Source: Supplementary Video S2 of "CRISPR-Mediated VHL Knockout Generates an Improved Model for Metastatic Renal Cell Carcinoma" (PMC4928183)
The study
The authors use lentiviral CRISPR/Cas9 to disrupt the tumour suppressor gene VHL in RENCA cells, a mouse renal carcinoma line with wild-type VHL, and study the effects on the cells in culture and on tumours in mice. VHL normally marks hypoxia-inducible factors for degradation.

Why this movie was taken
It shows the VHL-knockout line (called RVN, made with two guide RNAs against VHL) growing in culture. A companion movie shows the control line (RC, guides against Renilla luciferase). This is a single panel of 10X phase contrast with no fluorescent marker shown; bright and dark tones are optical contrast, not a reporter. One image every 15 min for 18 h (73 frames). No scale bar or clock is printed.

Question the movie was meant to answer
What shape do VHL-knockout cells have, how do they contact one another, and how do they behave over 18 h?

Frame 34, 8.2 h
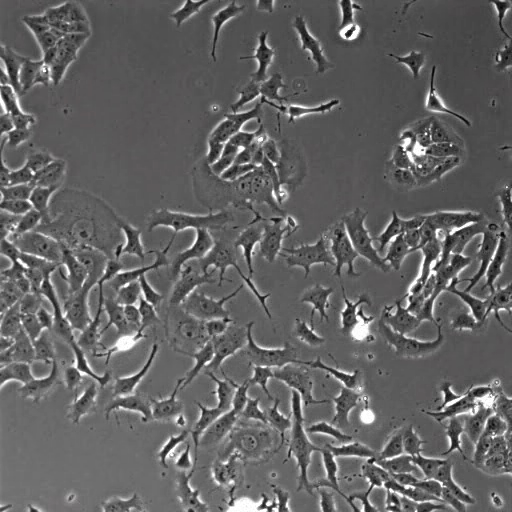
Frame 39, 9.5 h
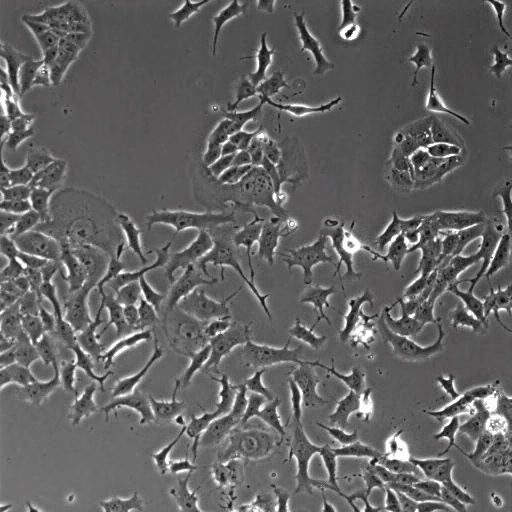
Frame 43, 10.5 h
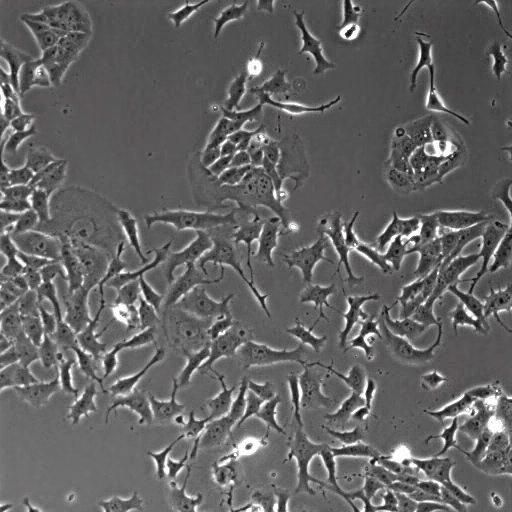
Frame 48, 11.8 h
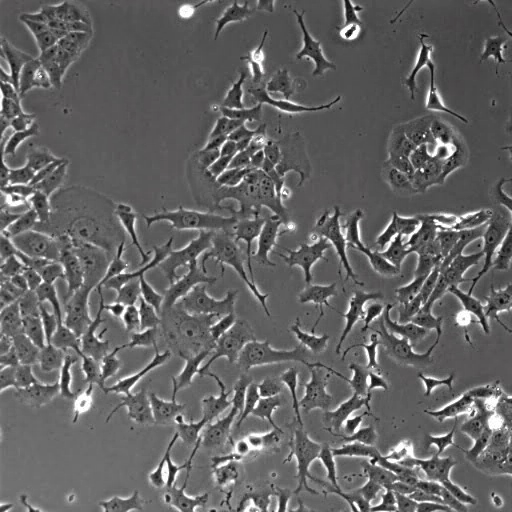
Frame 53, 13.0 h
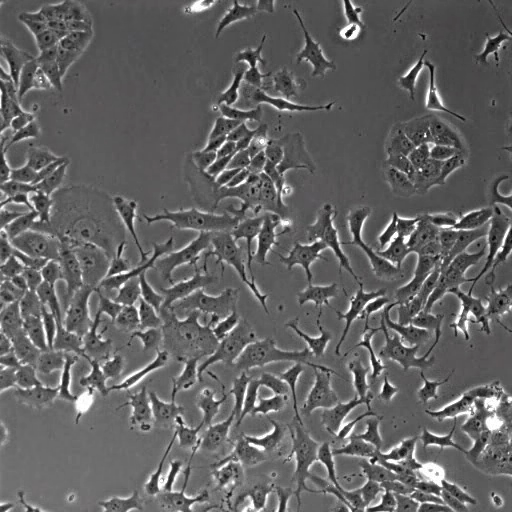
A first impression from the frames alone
A cell seems to detach from a cluster beside a probably dying cell, then lives alone. At 8.0-9.2 h a pointed cell sits on the corner of the right-edge cluster. At 9.5 h it holds on by a thin process, and by 9.8 h a small star-shaped cell lies free in the gap. It changes its long axis many times, stays near the same place for about 6 h, then moves away dragging a very long curved tail at 16.8-18 h. My notes stressed that no island disperses and missed this single-cell escape. It overlaps in time with the cell that swells into a bubbly ball in the same cluster (9.2-9.5 h). Inference: rounding or death next door may have loosened its contacts, making this a rare step from cohesive to solitary spindle. Coincidence is equally possible, and so is a spindle that was only ever tip-attached.

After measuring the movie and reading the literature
A visiting spindle cell leaves a cell cluster
The kidney cancer cell that seemed to break out of a cluster beside a dying neighbour was already outside when filming began: it slid in from open space, rested against the cluster's edge for about four hours, let go, and later moved back towards the same cluster.

Whether dying neighbours cause departures was not testable here: one release was followed in detail and nothing marks death or junctions. What could be tested is where the cell came from, and that went against the proposed story.

The first reader saw a VHL-knockout cell leave a cluster while a neighbour rounded up. The separation is real: one stalk at 9.5 h, free at 9.75 h, solitary for hours, later trailing a long process.

Tracked backwards, this one cell is already a spindle in bare space at the first frame, touching the cluster only by a thin process. Its body stays out for about 4.5 h, then slides in and rests against one outermost cell from about 5.75 h. Automatic tracking failed during the slide, but enlarged consecutive frames show it to be continuous. It is never enclosed by cluster cells. About 4 h later it lets go, and from about 16 h its body moves back towards the same cluster. So it did not turn from cohesive to solitary during the movie.

The evidence on cause is weaker. An outward protrusion appears at 7.0-7.25 h, shortly before the first neighbour rounds or brightens at 7.5-7.75 h. Both balls are 45-63 pixels away with a cell between. A second spindle joined the same cluster just after the first ball appeared. By a rough map, 37% of cell-covered area lies within 50 pixels of a recent ball, so such pairings are common.

Against my reading: the ball did precede release; the protrusion's lead is only one to three frames; and the two other partings I followed also had something bright in view, in one case early brightness in the same cluster, in the other an object present throughout. None of the three is therefore a clean ball-free comparison. A scratch-movie cell that I first counted as a release is still faintly tethered at frame 20 and is dropped. Clean repeats in other movies are 0 of 3; sampled control frames show no single cell leaving, but no rate was measured.

The source paper reports reduced cell-cell contact and individual movement, with less E-cadherin and more N-cadherin. Neural crest cells with that cadherin switch show protrusion away followed by separation; applying that here is inference. Related knockout cells migrate faster. What remains is one anecdotal visit by a weakly cohesive cell, of low interest.

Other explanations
1. Rounding or dying neighbour triggered release. FOR: ball 1 brightened 2.0 h, and ball 2 within 0.25-0.5 h, before the first free frame; bright objects were in view near 3 of 3 partings. AGAINST: outward protrusion 1-3 frames earlier; 45-63 px and an intervening cell; a second cell joined the cluster after ball 1. Such proximity is common: by a crude map 37% of cell-covered area lies within 50 px of a ball in the previous 2 h. Death is not shown; dividing cells also round up. Probability 0.10.
2. A cohesive cluster member became solitary during the movie. AGAINST: already outside and spindle-shaped at 0 h. Probability 0.02.
3. Identity swap at f20-23. AGAINST: continuous slide in consecutive enlarged frames. Probability 0.02.
4. Active repulsion by contact (contact inhibition of locomotion), a mechanism inside the leading explanation. FOR: protrusion opposite the contact precedes release. AGAINST: about 4 h of contact and a later return. Untested; about 0.3 that it contributed.

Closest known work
PMC4928183 (source; opened at passages): same cells; reduced contacts and individual movement; no transient visit described.
PMC4552721 (opened at passages), nearest on mechanism: after the E-to-N-cadherin switch neural crest cells make transient contacts, protrude away and separate (nearly 80% of collisions). Same order of protrusion then separation; differs in cell type, pairwise collisions and quantified sample.
PMC10110583 (opened at passages), nearest on model: RENCA VHL knockouts undergo EMT and migrate faster by time-lapse; no contact lifetimes in the passages read.
PMC3313965 (search abstract only): junction disassembly in HGF scatter assays.
Left as new: only one anecdotal visit lasting about 4 h. One search for dying neighbours causing detachment returned nothing on point, which is not evidence of absence.

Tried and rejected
Automatic soma tracking failed at f20-21 (checked by eye). The contact-line intensity test cannot tell adhesion from a gap. The proximity map uses a crude cell mask, pools dividing, dying and debris balls, and missed ball 1 at f35; the 37% is rough. The RVN scratch cell first read as released by f16 is still faintly tethered at f20 and has a rounded body stuck to it at f1-6, so it was dropped as a repeat. The two other partings in the main movie do not serve as ball-free controls. Departure rates with and without rounded neighbours were not scored.

